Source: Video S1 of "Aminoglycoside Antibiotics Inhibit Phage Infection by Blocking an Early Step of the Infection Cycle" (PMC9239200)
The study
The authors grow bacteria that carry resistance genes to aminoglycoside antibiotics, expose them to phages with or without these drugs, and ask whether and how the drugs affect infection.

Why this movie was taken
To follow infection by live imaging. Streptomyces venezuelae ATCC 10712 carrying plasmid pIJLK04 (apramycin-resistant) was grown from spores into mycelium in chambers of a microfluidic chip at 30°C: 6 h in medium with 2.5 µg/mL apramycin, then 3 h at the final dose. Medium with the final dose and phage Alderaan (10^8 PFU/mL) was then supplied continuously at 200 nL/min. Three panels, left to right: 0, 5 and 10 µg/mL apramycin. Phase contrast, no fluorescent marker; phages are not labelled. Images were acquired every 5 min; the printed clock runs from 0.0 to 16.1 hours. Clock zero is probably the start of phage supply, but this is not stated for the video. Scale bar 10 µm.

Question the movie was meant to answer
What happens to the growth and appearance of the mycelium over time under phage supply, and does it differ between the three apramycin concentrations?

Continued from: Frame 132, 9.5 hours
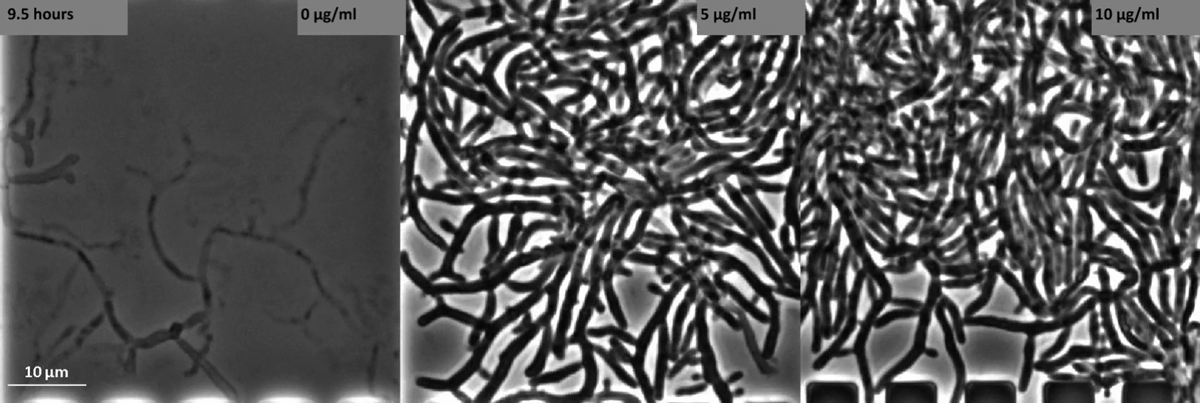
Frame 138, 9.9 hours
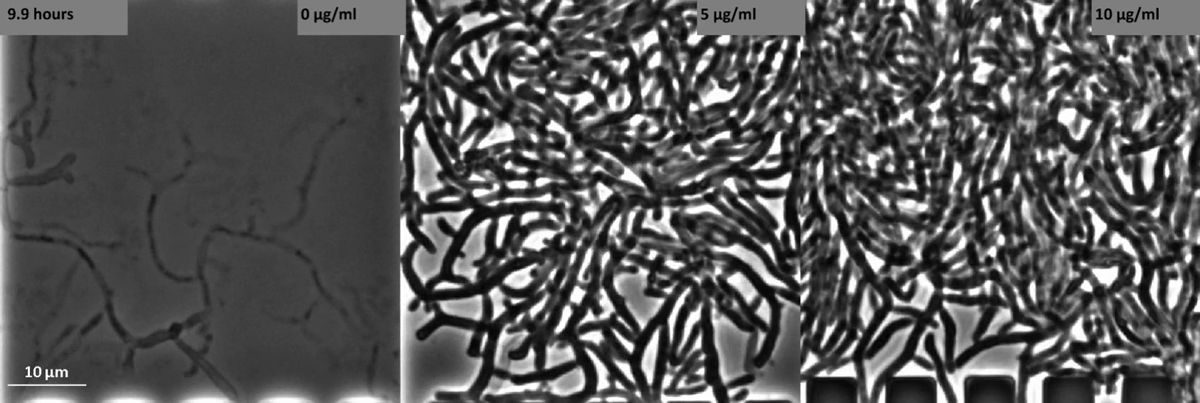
The mycelia with apramycin keep extending at their tips, and growth now pushes them toward the open edge and into the remaining gaps. At 10 µg/mL, a free lateral gains about 1.5 µm and a nearby bud about 1 µm. A hypha also intrudes into an enclosed gap and bends into a tight hook, probably because its tip or stem met resistance. Dark knots form just behind it; crossing hyphae are likelier than damage, because the surrounding network holds together and shows no pale breaks.

At 5 µg/mL, hyphae fill more of the edge space. The grey hyphal end there is still visible beside its sharp, dark neighbour, fainter than before, and dark branches are beginning to cross the space around it. It has now stayed emptied for more than an hour without refilling, so this compartment was very probably lost, while the hyphae around it keep growing. A small granular patch within the crowd could be overlap or perhaps local lysis.

Without drug, the remnants stay inert. The gap between drug-free and drug-treated biomass keeps widening, supporting sustained protection, although crowding hides small losses.

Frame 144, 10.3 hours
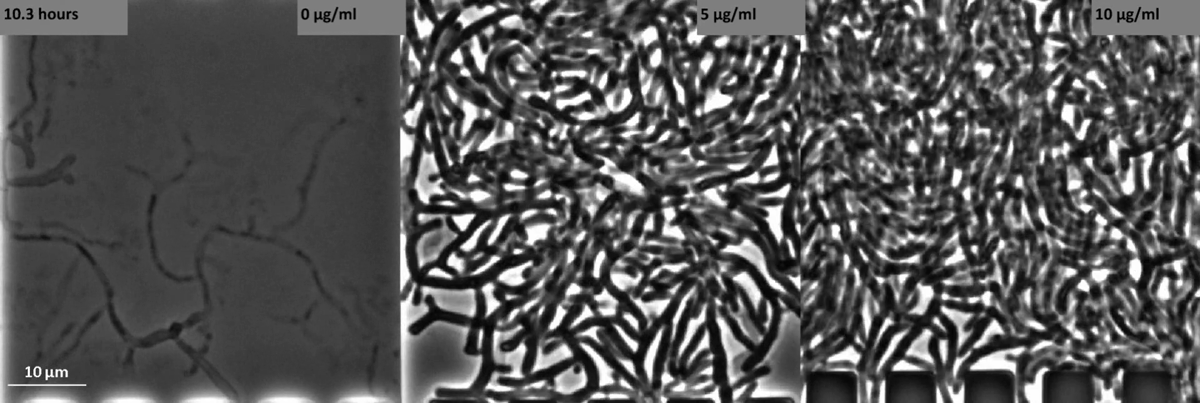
The mycelia with apramycin now run out of open space, so continued polar growth goes into packing. At 5 µg/mL, branching hyphae close a gap several micrometres wide in the lower network. Beside the chamber wall, a main hypha and its laterals tilt over together while the enclosed space narrows, which probably means that expansion in the crowd behind shears them sideways. At 10 µg/mL, hyphae fill most remaining gaps and press close to the pillars at the open edge.

The densest regions turn grey and blurred, most strongly at 10 µg/mL. Hyphae probably overlap or stack in depth, since total biomass keeps rising and no pale ghosts stand out, but small losses could be hidden. The granular patch at 5 µg/mL persists and its surroundings look more blurred; overlap or limited lysis remain possible.

Without drug, the remnants do not change, so nothing has regrown in about two hours.

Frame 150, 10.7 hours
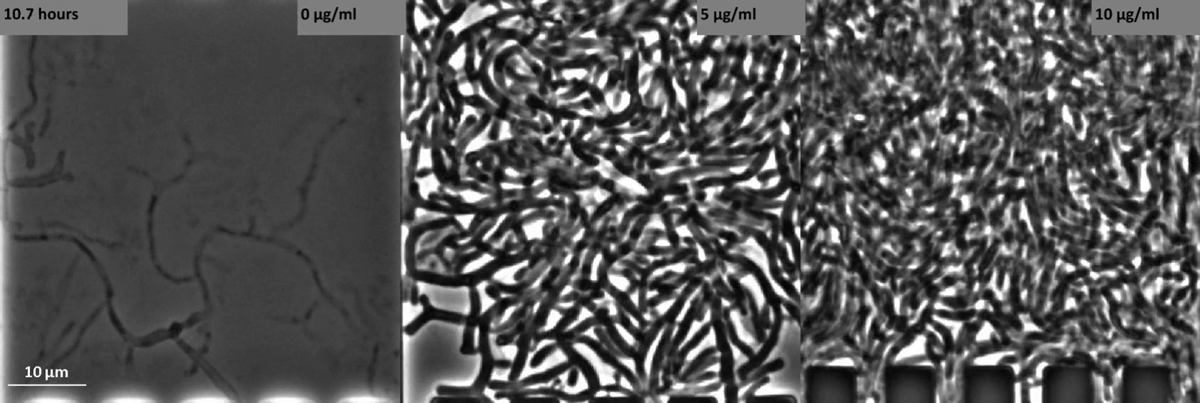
The mycelium at 10 µg/mL has probably begun to grow out of a single layer. Its long parallel bundles give way to a mottled pattern of short dark segments and spots, and the triangular gaps beside the pillars narrow. With little lateral space left, tips and branches probably push over, under and between older hyphae, so many are now seen crossing or partly end-on. The pillars stay sharp, which makes a simple focus shift less likely. Fragmentation or scattered lysis could give a similar texture, but no emptied outlines stand out and the chamber stays densely filled.

At 5 µg/mL, hyphae remain individually dark and still extend. They fill much of the pocket beside the chamber wall, the forked branch below it now reaches that wall, and a stub near the open edge lengthens by about 1 to 2 µm. The granular patch does not spread clearly.

Without drug, the remnants are unchanged. Protection is now easier to judge at 5 than at 10 µg/mL.

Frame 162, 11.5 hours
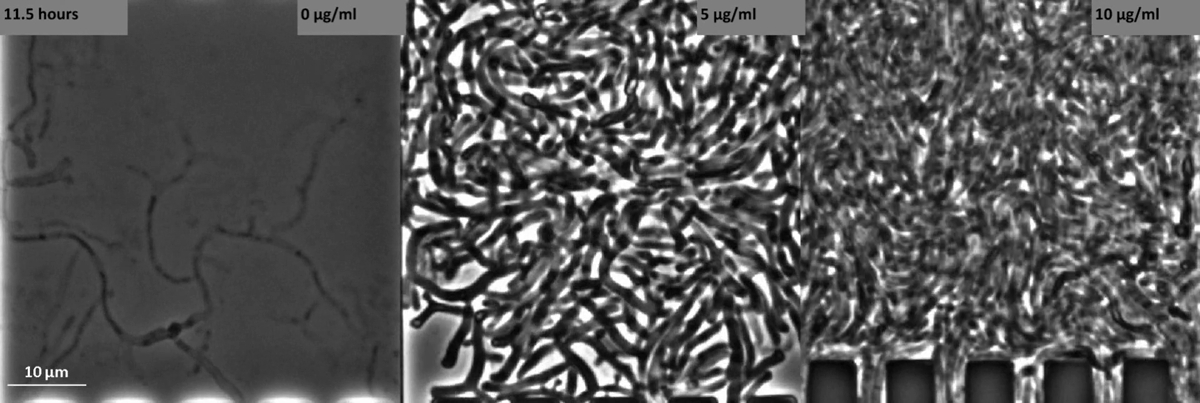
At 10 µg/mL, the mycelium closes most of its last open gaps, and the change to a multilayered mat that I suspected now looks more likely. The triangular spaces beside the pillars have largely filled by 11.1 hours, and by 11.5 hours few hyphae can be followed for any distance through the fine grey mesh. Hyphae also occupy the channels between pillars, probably pushed or growing toward the open side. Local lysis inside the mat could be hidden, but gaps shrink rather than open, so net growth still exceeds any loss.

The 5 µg/mL mycelium follows later. The pale central gap breaks up as hyphae cross it, and more short, overlapping segments appear. In the pocket beside the chamber wall, a blunt, dark branch roughly doubles to about 6 µm from the forked hypha, clear evidence of active polar growth. One arm of the same fork does the opposite: between 11.1 and 11.5 hours it draws back from the wall by about 2 µm and turns pale at its end, as a hypha losing turgor would. Growth and local damage now sit side by side.

Without drug, the remnants stay inert, so the difference in survival persists.

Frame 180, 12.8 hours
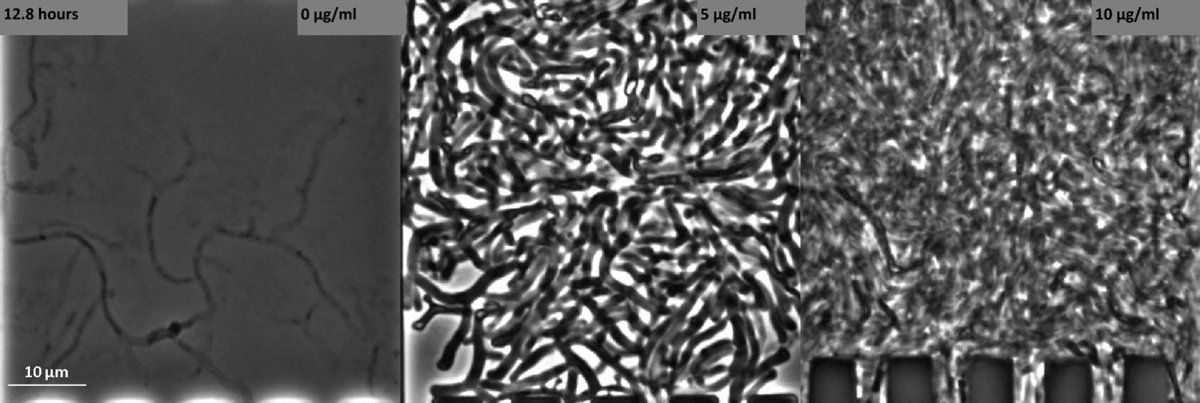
Growth at 5 µg/mL has almost stopped. The network barely rearranges over 1.3 hours, and the blunt branch in the pocket beside the wall gains no clear length despite open space around it. Crowding alone therefore cannot explain the arrest; poor nutrient supply through the dense mycelium, entry into stationary phase or late infection could. Some hyphae now show paler interiors within dark outlines, and the fork end that drew back from the wall stays pale. That may mean early cytoplasmic loss, although no emptied network or fresh debris appears.

At 10 µg/mL, the mat becomes finer and hazier as its last pale gaps close. A dark hypha about 12 µm long appears between 12.0 and 12.4 hours and then stays. Tips here never grew that fast, so it was probably pushed into the focal plane, which supports a layered, shifting mat.

Without drug, a short branch near the chamber edge, emptied hours earlier, fades by 12.8 hours, probably as its wall breaks down. Nothing regrows.

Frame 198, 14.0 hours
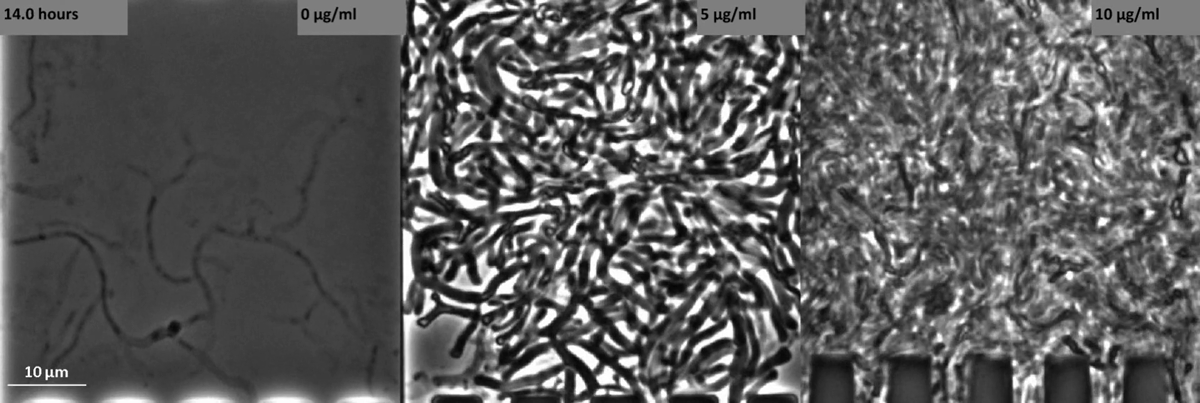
A compartment at 5 µg/mL lyses in the open. Between 12.8 and 13.2 hours, the dark hypha bordering the pocket beside the chamber wall, about 9 µm long, and the arm that runs from its foot along the chamber edge both turn into pale ghosts with granular debris around them. The loss ends sharply against a dark stretch, so a cross-wall probably contained it. This closely resembles the drug-free lysis, so phage is the likely cause, although other lysis is possible: protection at this dose is strong but not complete.

The blunt branch and the fork shift at the same moment, probably because the hypha that held them in place lost its turgor. The blunt branch gains no length by 14.0 hours. Two short dark branches enter the small gap above the fork, so some poles may still work, but most of the network stays in place and the near-arrest continues. No wave of lysis follows, unlike without drug, perhaps because slow-growing hyphae support phage poorly or the drug still blocks most infections.

At 10 µg/mL, the mat still reorganises in depth. The dark 12 µm hypha largely drops from view by 13.2 hours, while curved, wavy bundles appear from 13.6 hours, probably as compressed hyphae buckle and slide between layers. Small pale rings along the side could be hyphae seen end-on or emptied segments, but no open ghost area forms.

Without drug, the remnants stay inert.

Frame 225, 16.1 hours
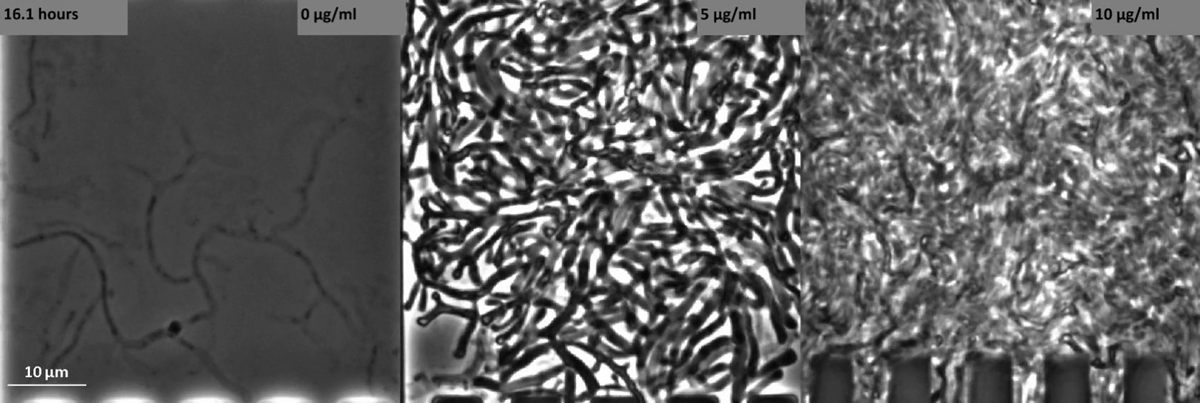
The mycelium at 5 µg/mL persists to the end, but it no longer shows clear net growth. Most hyphae stay dark and in place, and the blunt branch beside the wall does not lengthen. The compartment that lysed beside it stays an empty outline, and no neighbouring hypha follows. In the upper and central network, pale gaps widen after 15 hours and a few hyphae become thin dark outlines around bright interiors. Hyphae sliding apart or between layers could open the gaps; further local lysis is also possible, but no wave of ghosts spreads.

At 10 µg/mL, the mat rearranges less and less and is almost still by the last hour, while the chamber stays filled. It may have reached the limits of space or nutrients. Individual viability cannot be judged there.

Without drug, a small dark segment beside the spore region fades after 15.3 hours, leaving one round dark body. No hypha regrows.

The drug-free mycelium therefore collapsed from about 6 hours, while both apramycin-treated mycelia filled their chambers and lost only isolated stretches. This supports strong but incomplete protection, probably through a block inside the infection cycle, but the movie cannot show which step fails.

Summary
Streptomyces hyphae build wall at their tips and branch, with cross-walls dividing the mycelium into compartments. A lytic phage turns a compartment's synthesis to phage production and then breaks its wall. All three mycelia grew at first, with the fastest tips without drug. In the drug-free chamber, tips forked from about 3.6 hours and slowed from about 10 µm/h to 1 to 2 µm/h by 5.3 hours, while growth at 5 µg/mL continued. At 6.1 hours the first compartments, in two separate places, had emptied into pale ghosts, one with granular debris, very probably by phage lysis. Loss spread in scattered steps until little dark mycelium remained at 8.6 hours, and nothing regrew by 16.1 hours.

With apramycin, hyphae kept extending and branching past that collapse and filled most of their chambers by about 10 hours. Isolated stretches were still lost: a single hypha at 10 µg/mL paled and shrank within the first hour, a branch there paled by 7.8 hours, a hyphal end at 5 µg/mL emptied by 8.6 hours, and a hypha at 5 µg/mL became a ghost with debris by 13.2 hours. At 10 µg/mL the mycelium became a dense mat, probably several layers deep; at 5 µg/mL hyphae stayed individually visible but nearly stopped growing after about 12 hours. Apramycin probably blocks a step inside the infected cell, but the movie cannot show which.

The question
The movie clearly answers whether the outcome differs with and without drug: under phage supply, the drug-free mycelium grew, stalled and collapsed (6.1 and 8.6 hours), while both treated mycelia expanded (8.6 and 10.3 hours) with only local losses. It answers only partly whether 5 and 10 µg/mL differ. The 10 µg/mL mat ended denser (16.1 hours), but starting biomass differed, and crowding could hide small losses. The cause is also only partly shown: phages are unlabelled, there is no phage-free chamber, and each dose has one field. Prevention of mass lysis is well supported; complete protection is not, and the blocked step is not shown.

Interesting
1. Drug-free tips forked about two hours before the first lysis and slowed well before it, while tips at 5 µg/mL did not slow. Infection may disturb polar growth before it kills. Confidence is moderate for the slowing and low for the forking, because some treated tips forked too. Imaging DivIVA-mCherry with labelled phage DNA, with and without phage, would test this.

2. Ghosts ended sharply beside dark hyphae, and separated stretches emptied at different times. Cross-walls probably contain each lysis, giving uninfected compartments a delay. Confidence is fairly high for containment, lower for its benefit. In other work, limited damage destroyed almost whole microcolonies of an S. venezuelae ftsZ mutant that lacks cross-walls (PMC5680176). An FtsZ-YFP or membrane marker could map cross-walls against lysis boundaries, and the ftsZ mutant should lose contents over longer stretches under phage.

3. At 5 µg/mL one hypha lysed with debris at 13.2 hours, hours after the drug-free collapse, yet no wave followed. Protection may be leaky, with each rare infection failing to spread, or the loss may be unrelated to phage. Confidence is fairly high that the compartment lysed, low for the cause. Replicate chambers with a viability dye, phage counts in the outflow and matched phage-free controls would separate these.

